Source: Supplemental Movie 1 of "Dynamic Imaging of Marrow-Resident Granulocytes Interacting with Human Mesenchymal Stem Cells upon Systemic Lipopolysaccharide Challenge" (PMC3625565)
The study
The authors infuse fluorescently labelled, clinical-grade hMSCs intravenously into immune-competent mice and use two-photon microscopy to follow single hMSCs and host innate immune cells in living bone marrow, with a systemic lipopolysaccharide (LPS) challenge.

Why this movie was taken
To film both cell types in one marrow region before and after LPS. The skull (calvarium) marrow of a live, anaesthetised LysM+/GFP mouse is imaged through intact bone, starting about 20 h after injection of 8 million hMSCs. Green: GFP from the lysozyme M locus, marking host neutrophils and monocytes. Red: CellTracker Orange dye loaded into the hMSCs before infusion; dye-bearing debris would also be red. Yellow: red and green overlap in the image. Single panel after a title card. Image stacks were taken every 30 s; the printed clock (h:min:s) runs to 2:59:30. LPS (100 ng, i.v.) is given at 60 min, marked by a flash. Scale bar 20 µm.

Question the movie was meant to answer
How do the green and red cells behave, and how do they relate to each other, before and after LPS?

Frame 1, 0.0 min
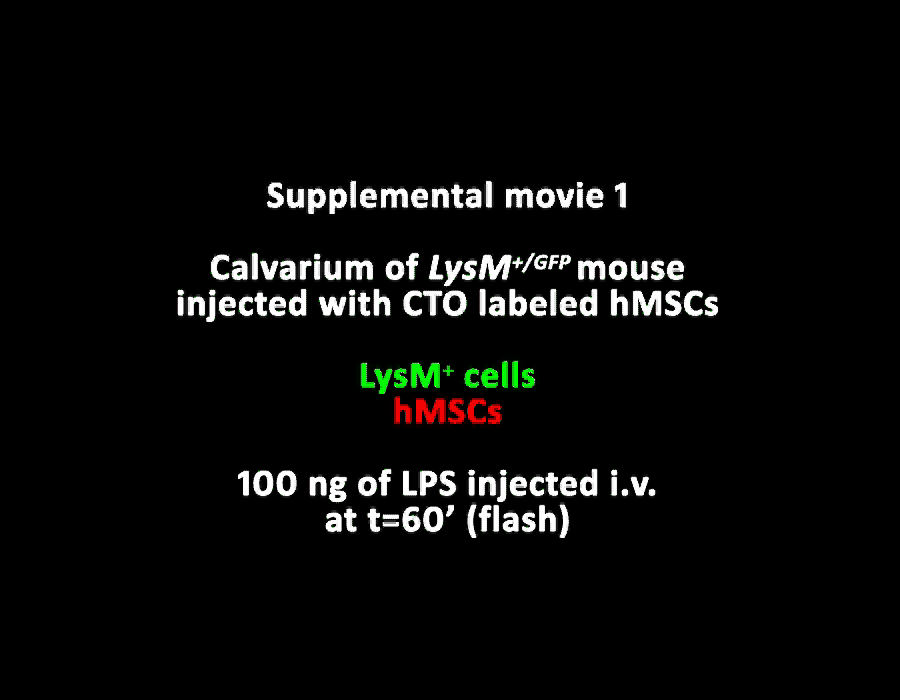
Skull bone marrow makes and stores innate immune cells. Neutrophils and monocytes mature among stromal cells and thin-walled sinusoids, held there largely by CXCL12 acting on CXCR4 until signals release them into blood. In this LysM+/GFP mouse, these myeloid cells report themselves through GFP made from the lysozyme M locus. The second population is foreign: human MSCs, loaded with CellTracker Orange and infused about 20 h earlier. In other work, most intravenously infused MSCs lodge in lung capillaries and many die within a day or so, so those reaching marrow are probably few. Because the dye marks material rather than living identity, it could also report fragments, or cargo eaten by host phagocytes.

The experiment gives an hour of baseline, then intravenous LPS. LPS is sensed through TLR4 on myeloid cells, endothelium and stroma; elsewhere it raises G-CSF and chemokines and alters neutrophil motility and release within minutes to hours. The question is whether host cells ignore, contact or engulf the human cells, and whether LPS changes that.

The tissue's state cannot yet be judged: this frame is only the title card, confirming the labels and LPS at 60 min, with no marrow cells shown.

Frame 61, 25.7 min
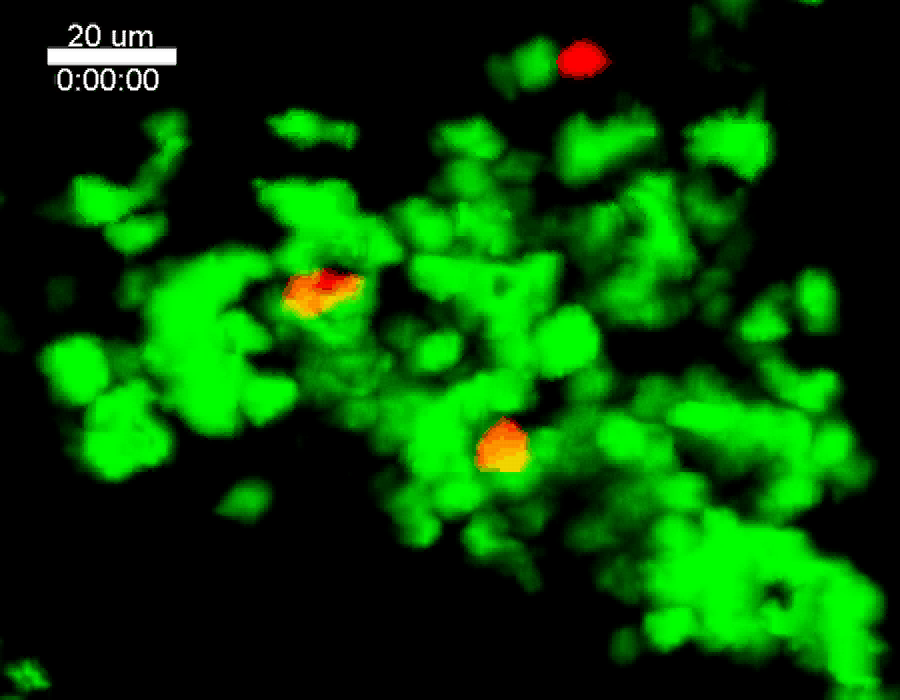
At the start of baseline (the movie's clock reads 0:00:00), the marrow holds a dense reserve of LysM-GFP myeloid cells. They are packed into irregular cords, mostly as bodies about 10 µm across, which fits neutrophils and monocytes. Some are rounded and others elongated, so some may be crawling, but one time point cannot show it. The dark gaps probably hold sinusoids and GFP-negative marrow cells.

Only three CellTracker-bearing bodies appear, in keeping with few infused cells reaching marrow. They are roughly 6–12 µm across, whereas hMSCs in suspension usually measure 15–25 µm. They may therefore be shrunken cells, fragments or dye inside host phagocytes, though display thresholding could also trim them. One lies at the edge of the cluster, free of GFP and touching a myeloid cell. The other two sit within the myeloid mass and overlap GFP, which could mean engulfment, close contact, or cells stacked in depth. Any such association predates LPS.

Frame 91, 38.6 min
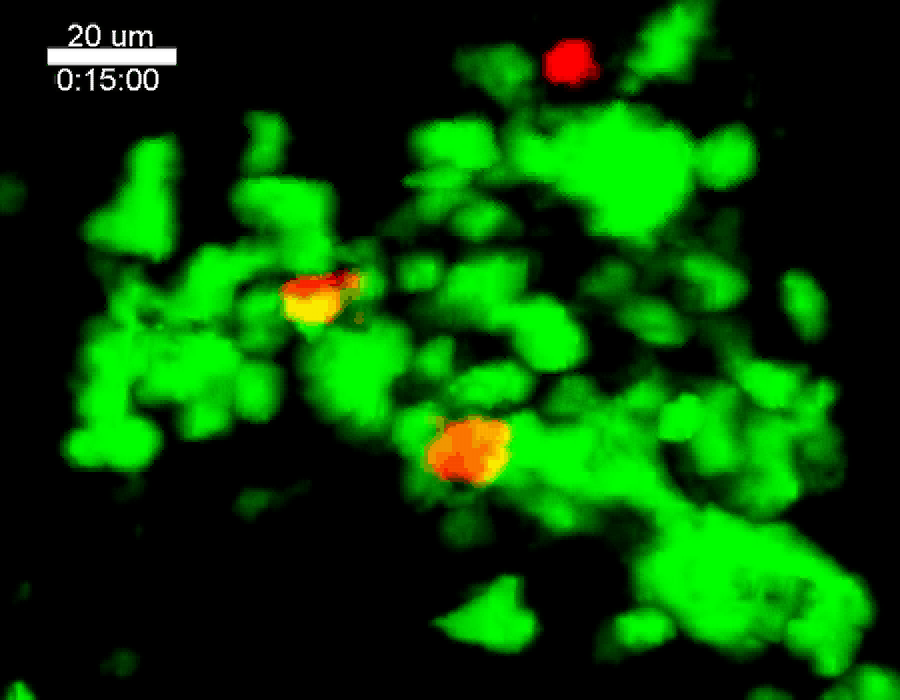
The LysM-GFP myeloid cells are motile before LPS, so this marrow is not a static store; their edges shift by about 1.1 µm/min. Near the GFP-free CellTracker body, cells that began separate pack into a mass over 20 µm across, mostly within the first 10 min, while the large cord on the opposite flank loosens. Below the reserve, a cell with a trailing tail then becomes wedge-shaped in the gap, probably crawling by actin-driven protrusion. Local chemoattractants could drive the gathering, but ordinary milling or stacking in depth could too.

The CellTracker bodies move far less, as expected of lodged cells or debris. In one, GFP overlap nearly vanishes by 2:30–5:00 and then returns, which favours myeloid cells sliding over it rather than stable engulfment. The other keeps its overlap and widens from about 8 to 13 µm, mainly after 10 min, by spreading, turning or gaining dye-bearing material. Human debris is already present: a separate fragment, 2–4 µm across, stands near this second body from 3:30 to 9:00 and again at 11:30–12:00, at first inside GFP signal, and smaller specks stay beside the first body from about 6:00. Phagocytes may be carrying some of it. The GFP-free body gains no lasting overlap.

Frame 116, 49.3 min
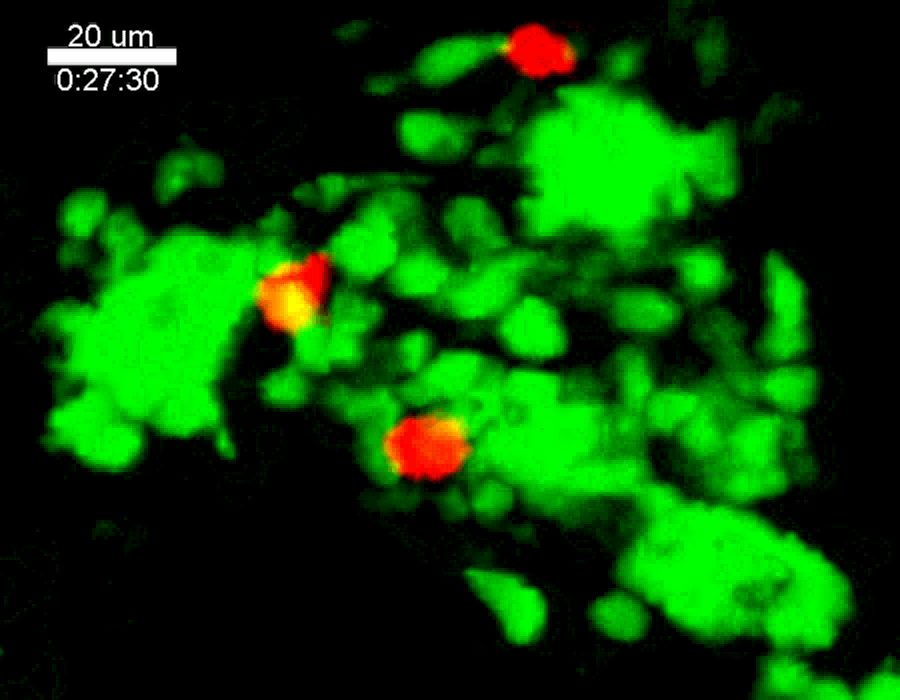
The LysM-GFP myeloid cells are gathering at a second site, still before LPS. On the flank of the reserve, separate cells merge into a mass roughly 30 µm across, slowly until about 21:00 and then rapidly by 25:30, while neighbours above it disappear, having joined it or left the imaged depth. The two CellTracker bodies in the reserve shift about 3 µm toward this flank in the same two minutes while the isolated body shifts the other way, so a tissue displacement probably sharpened the merge, but the mass persists afterwards. So does the earlier mass. Neutrophils swarm like this elsewhere, recruiting one another with LTB4 around dying cells; here the trigger is unknown, and imaging damage could contribute. The new mass abuts a CellTracker body without centring on it, so the human material is not clearly the target.

That body loses nearly all GFP overlap by 23:30, regains it abruptly by 25:30, and by 27:30 the overlap has changed sides, which again favours passing or stacked myeloid cells over settled engulfment, although the displacement may have contributed. The body in the cord also loses much of its overlap, mostly between 20:00 and 25:00. By contrast, an elongated myeloid cell keeps its narrow tip on or beside the isolated CellTracker body from about 21:00, probably probing it, with only slight overlap where they meet.

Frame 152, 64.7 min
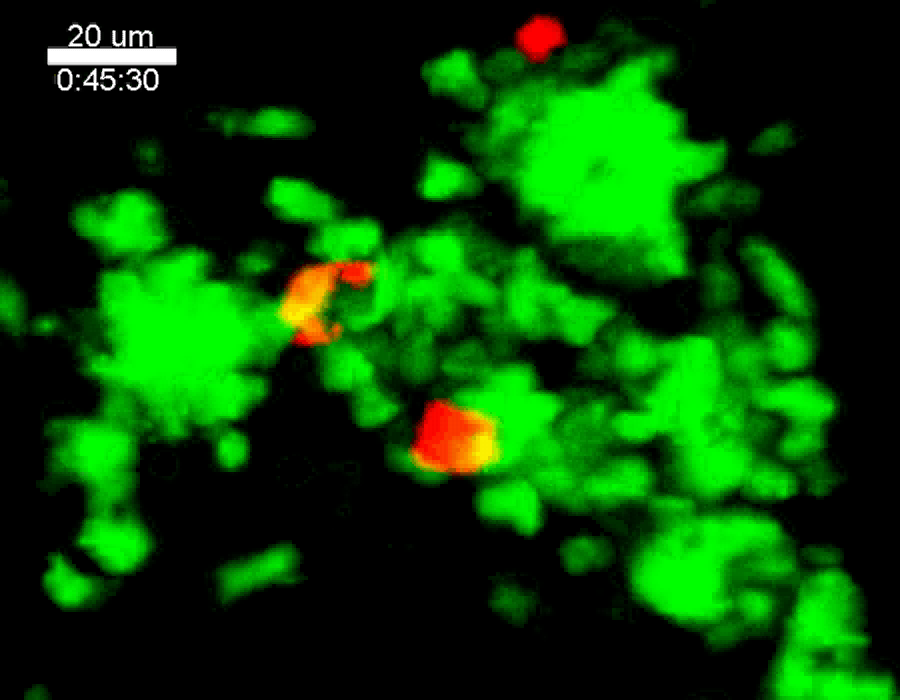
The host myeloid cells now appear to be reshaping one piece of human material, still 15 min before LPS. The CellTracker body beside the flank mass stays compact until about 33:30. Curved LysM-GFP cells then press around its free side, and the dye draws into strands and fragments by 39:30, and into a crescent around a dimly GFP-positive area by 45:30. Substantial overlap now persists throughout, so my earlier preference for passing cells weakens here. Phagocytes may be nibbling a dying hMSC or stretching while carrying its dye; a live hMSC deforming around a neighbour remains possible.

The reaction is not uniform. Myeloid cells flank the isolated body and overlap up to half of it twice, at 38:00–39:00 and 43:00–44:00, then leave it uncovered by 45:00. They therefore reach and briefly cover it without holding it. That body ends smaller and rounder, while the cord body stays largely intact.

The flank mass sheds cells from its lower edge, whereas the other enlarges, so both probably exchange members. Below, what is probably one crawling cell travels roughly 40 µm in bursts, covering nearly 30 µm in about 5 min from 29:30 at close to 6 µm/min and pausing for minutes between runs. Such stop-and-go movement fits amoeboid crawling.

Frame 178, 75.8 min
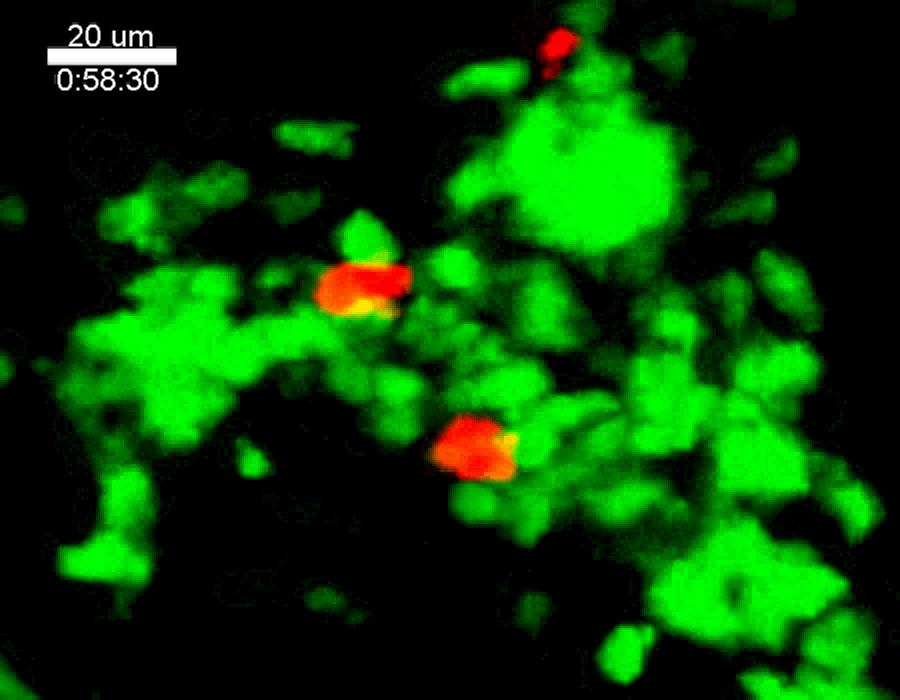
The reshaped human material is pulling itself back together, still just before LPS, so my picture of progressive nibbling weakens. Its CellTracker crescent straightens, and a small piece separates at about 50:00 and is no longer distinct by 54:00, probably rejoining. By 58:30 the dye forms a block about 14 µm long. It has shifted roughly 6 µm away from the flank mass, but the other two human bodies shift 2–3 µm the same way, so tissue movement accounts for part of this. Because GFP overlap persists but keeps shifting, a motile phagocyte carrying dye fits, as does a deformable hMSC jostled by neighbours.

The flank mass loosens as LysM-GFP cells extend from it in a band reaching the body, from about 50:00. They may be following it, or the cluster may simply be dispersing. The upper mass persists, while lower cord cells consolidate around a small GFP-negative centre, so clusters form and dissolve without LPS.

Myeloid cells also approach the isolated CellTracker body, which turns smaller and ragged only at 58:30; early fragmentation is possible, as is tilting out of depth. The cord body stays compact.

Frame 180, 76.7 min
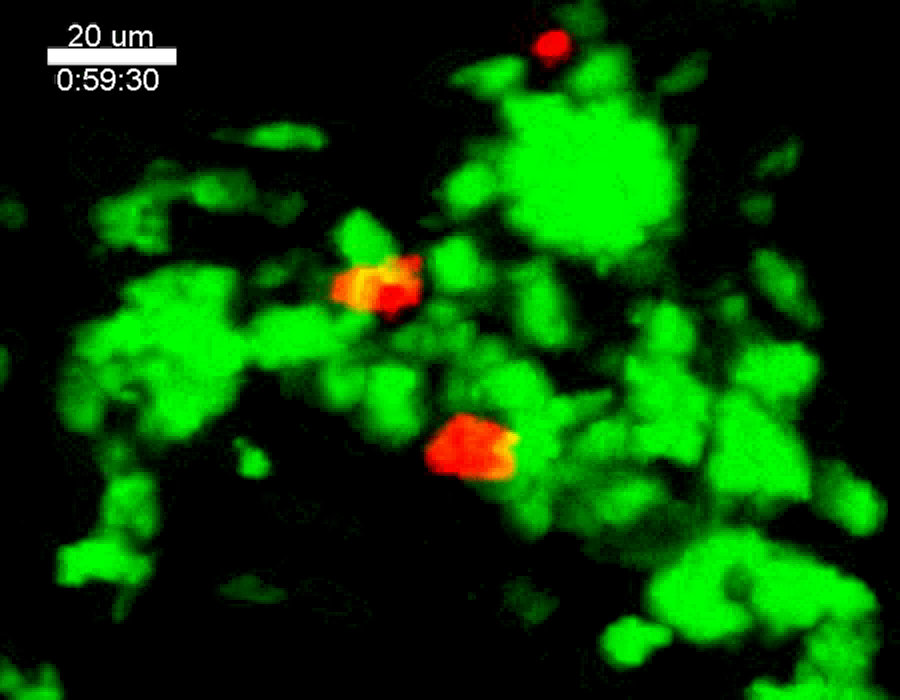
This is the eve of LPS, and the marrow is in motile steady state rather than at rest, so later responses must be judged against this activity. One slender LysM-GFP cell extends a thin front and then draws up its rear, advancing about 5 µm in a minute, which fits amoeboid crawling. The upper mass holds, while the flank mass rounds up and its link to the outgoing band narrows.

The isolated CellTracker body returns from ragged to a compact sphere about 6 µm across, so my suggestion of early fragmentation weakens; turning or tilting in depth fits better. The reshaped body shifts another 2 µm or so from the flank mass, as GFP overlap moves from its borders across its middle. Such rapid redistribution fits a myeloid cell sliding over it, or cytoplasm moving in a dye-carrying phagocyte. The cord body keeps its size and overlaps GFP only where it meets myeloid cells, while a neighbour beneath it leaves the imaged depth or moves away. That suggests contact rather than engulfment.

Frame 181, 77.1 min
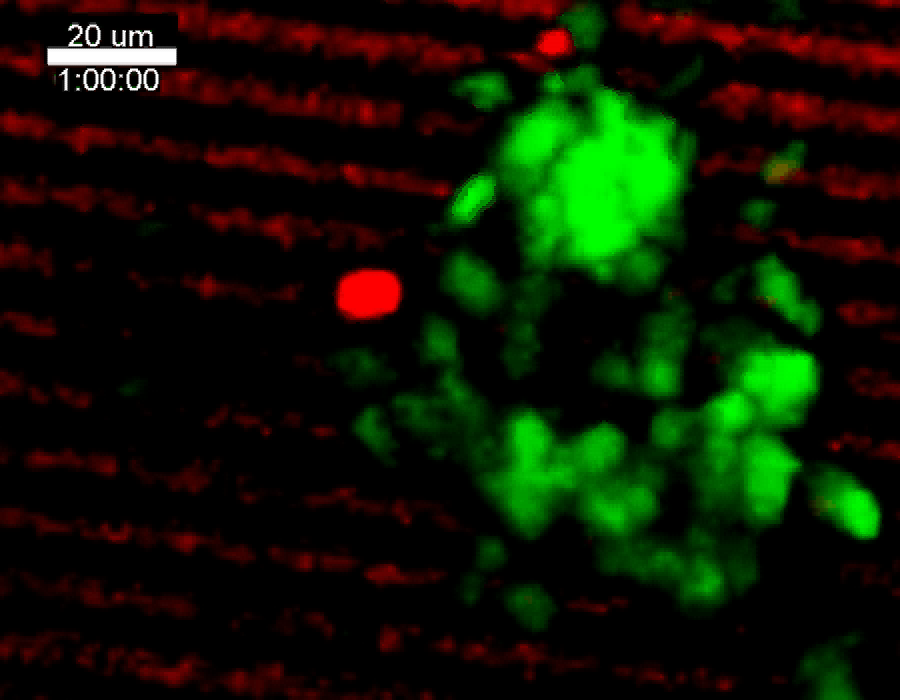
LPS enters the blood at this moment, but it has had no time to act: TLR4 signalling takes minutes to alter motility and longer to release cells. Within 30 s the LysM-GFP flank mass, the lower ring-like cluster and the cord CellTracker body all vanish while cells between them stay in place. That is too fast and patchy for migration or death, so the injection probably tilted the marrow or shifted its depth; the streaks across the field are not human material.

The disturbance is still informative. The upper mass, now less saturated, resolves into several bodies, supporting a multicellular cluster. The reshaped CellTracker body appears as a compact block about 10 µm long with no GFP overlap, down from 14 µm. If this is the same body at another depth, myeloid cells lay over or beside it, weakening my idea of a dye-carrying phagocyte, although dimmer GFP could hide some overlap. The isolated body persists. The response must be judged once the view recovers.

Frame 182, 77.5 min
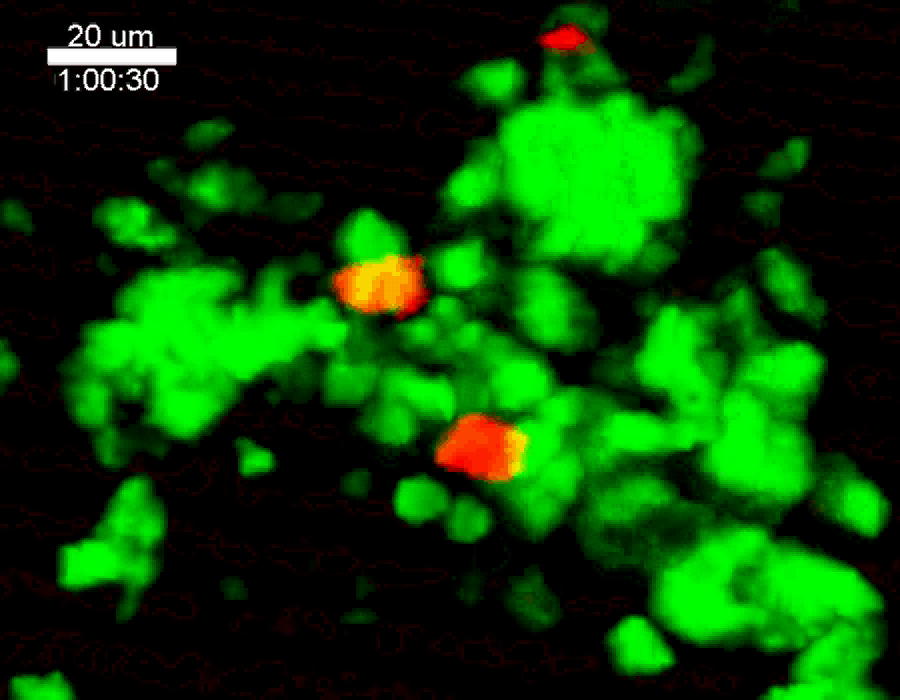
The marrow's myeloid architecture survived the injection, so LPS has not yet produced a visible response. Within 30 s the LysM-GFP flank mass, the lower cluster with its small GFP-negative centre, and the cord CellTracker body are all back near their earlier positions. Cells could not leave and reassemble that precisely so fast, which confirms that the tissue or focal plane was briefly displaced.

The reshaped CellTracker body again measures about 14 µm, with GFP across most of it and a myeloid cell against its upper side. Its GFP-free appearance should carry less weight than I gave it, because neighbouring GFP cells had vanished too; stacking in depth and a dye-carrying phagocyte both remain possible. The cord body overlaps GFP mainly along the edge facing the myeloid cord, which still favours contact. The isolated body looks flatter, probably through tilt.

This first recovered view is effectively the reference for later LPS effects: clusters and human–host associations already existed.

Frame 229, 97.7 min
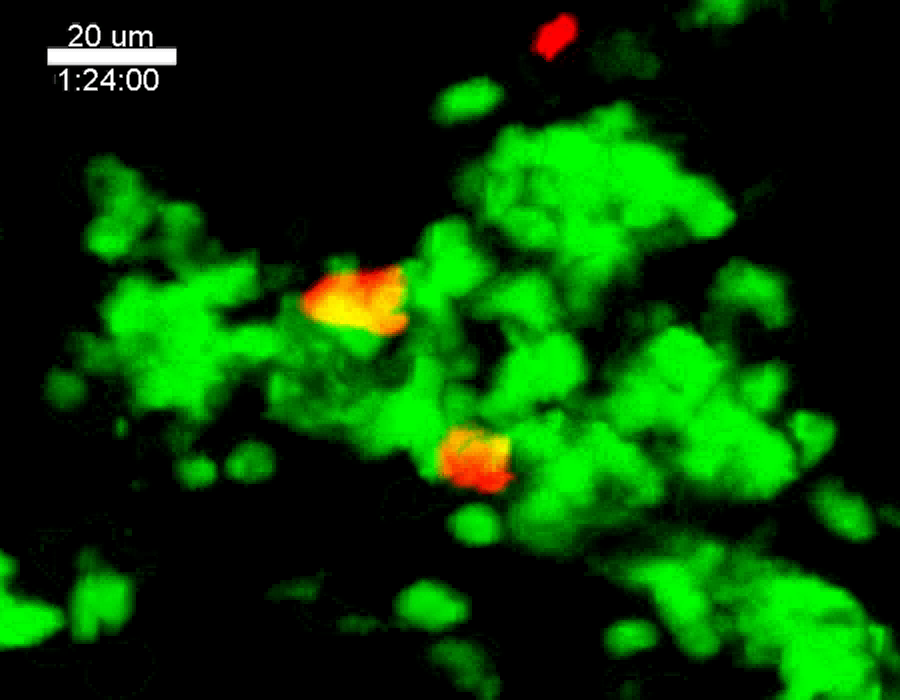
Over the first 24 min of LPS, LysM-GFP myeloid cells redistribute rather than leave en masse, and they move no faster than before. Their edges shift about 1.2 µm/min against about 1.1 at baseline, and their total area holds steady. The flank mass loosens steadily until about 1:20:00, then partly regroups, and the lower cluster opens around its GFP-negative centre by 1:08:30, later becoming an irregular band. Meanwhile, cells fill the space between the reshaped and cord CellTracker bodies, forming a nearly continuous network by 1:24:00. Similar remodelling preceded LPS, so any TLR4-driven chemokine signal has not yet changed their motility visibly.

Contact with the human material becomes uneven. The cord body's GFP overlap spreads from one edge across much of its area from 1:08:30, and a myeloid cell seems to notch its side around 1:12:00–1:16:00. It shortens from about 14 to 12 µm but keeps nearly the same area, so pressing or turning fits better than loss of material. The reshaped body lengthens to roughly 16–18 µm, its tapered end extending back toward the flank mass. The isolated body loses its neighbours and stays GFP-free, so LPS does not provoke indiscriminate engulfment here.

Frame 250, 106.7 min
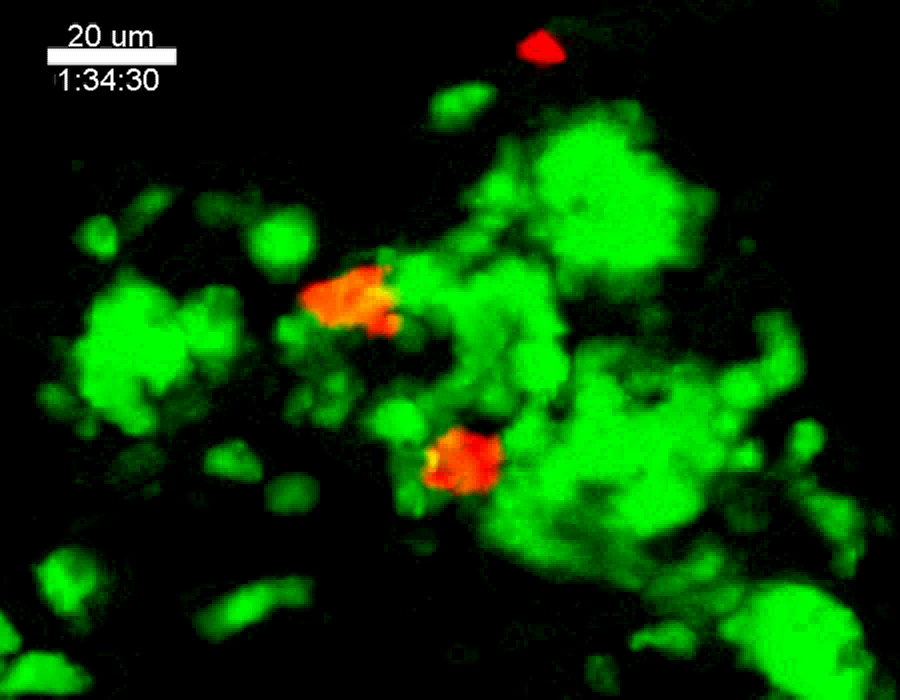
Between 24 and 34 min after LPS, the LysM-GFP myeloid cells begin to move faster, the first change that sets this period apart from baseline. Their edges shift about 1.4 µm/min against 1.1 before, and the rise is sustained from about 30 min after LPS. That lag fits LPS acting through newly released mediators such as chemokines rather than instantly.

The cells also draw into denser, separate clusters, undoing the near-continuous network. Those between the cord CellTracker body and the lower cluster coalesce into a mass nearly 40 µm across, clearest from 1:31:00. The flank mass briefly reaches toward the reshaped body around 1:29:00, then contracts, leaving a gap from 1:31:00. The upper mass opens and ends rounder. LPS-induced chemokines or LTB4 relay could drive this, but clustering also occurred at baseline.

The human material is not the centre of this gathering. The cord body loses most of its GFP overlap, keeping a thin edge on the side away from the new mass, and remains about 12–13 µm wide, which fits transient covering. The reshaped body stays put at roughly 15–17 µm while its overlap shrinks toward neighbouring myeloid cells, then spreads faintly again. The isolated body remains GFP-free despite a myeloid cell lingering nearby.

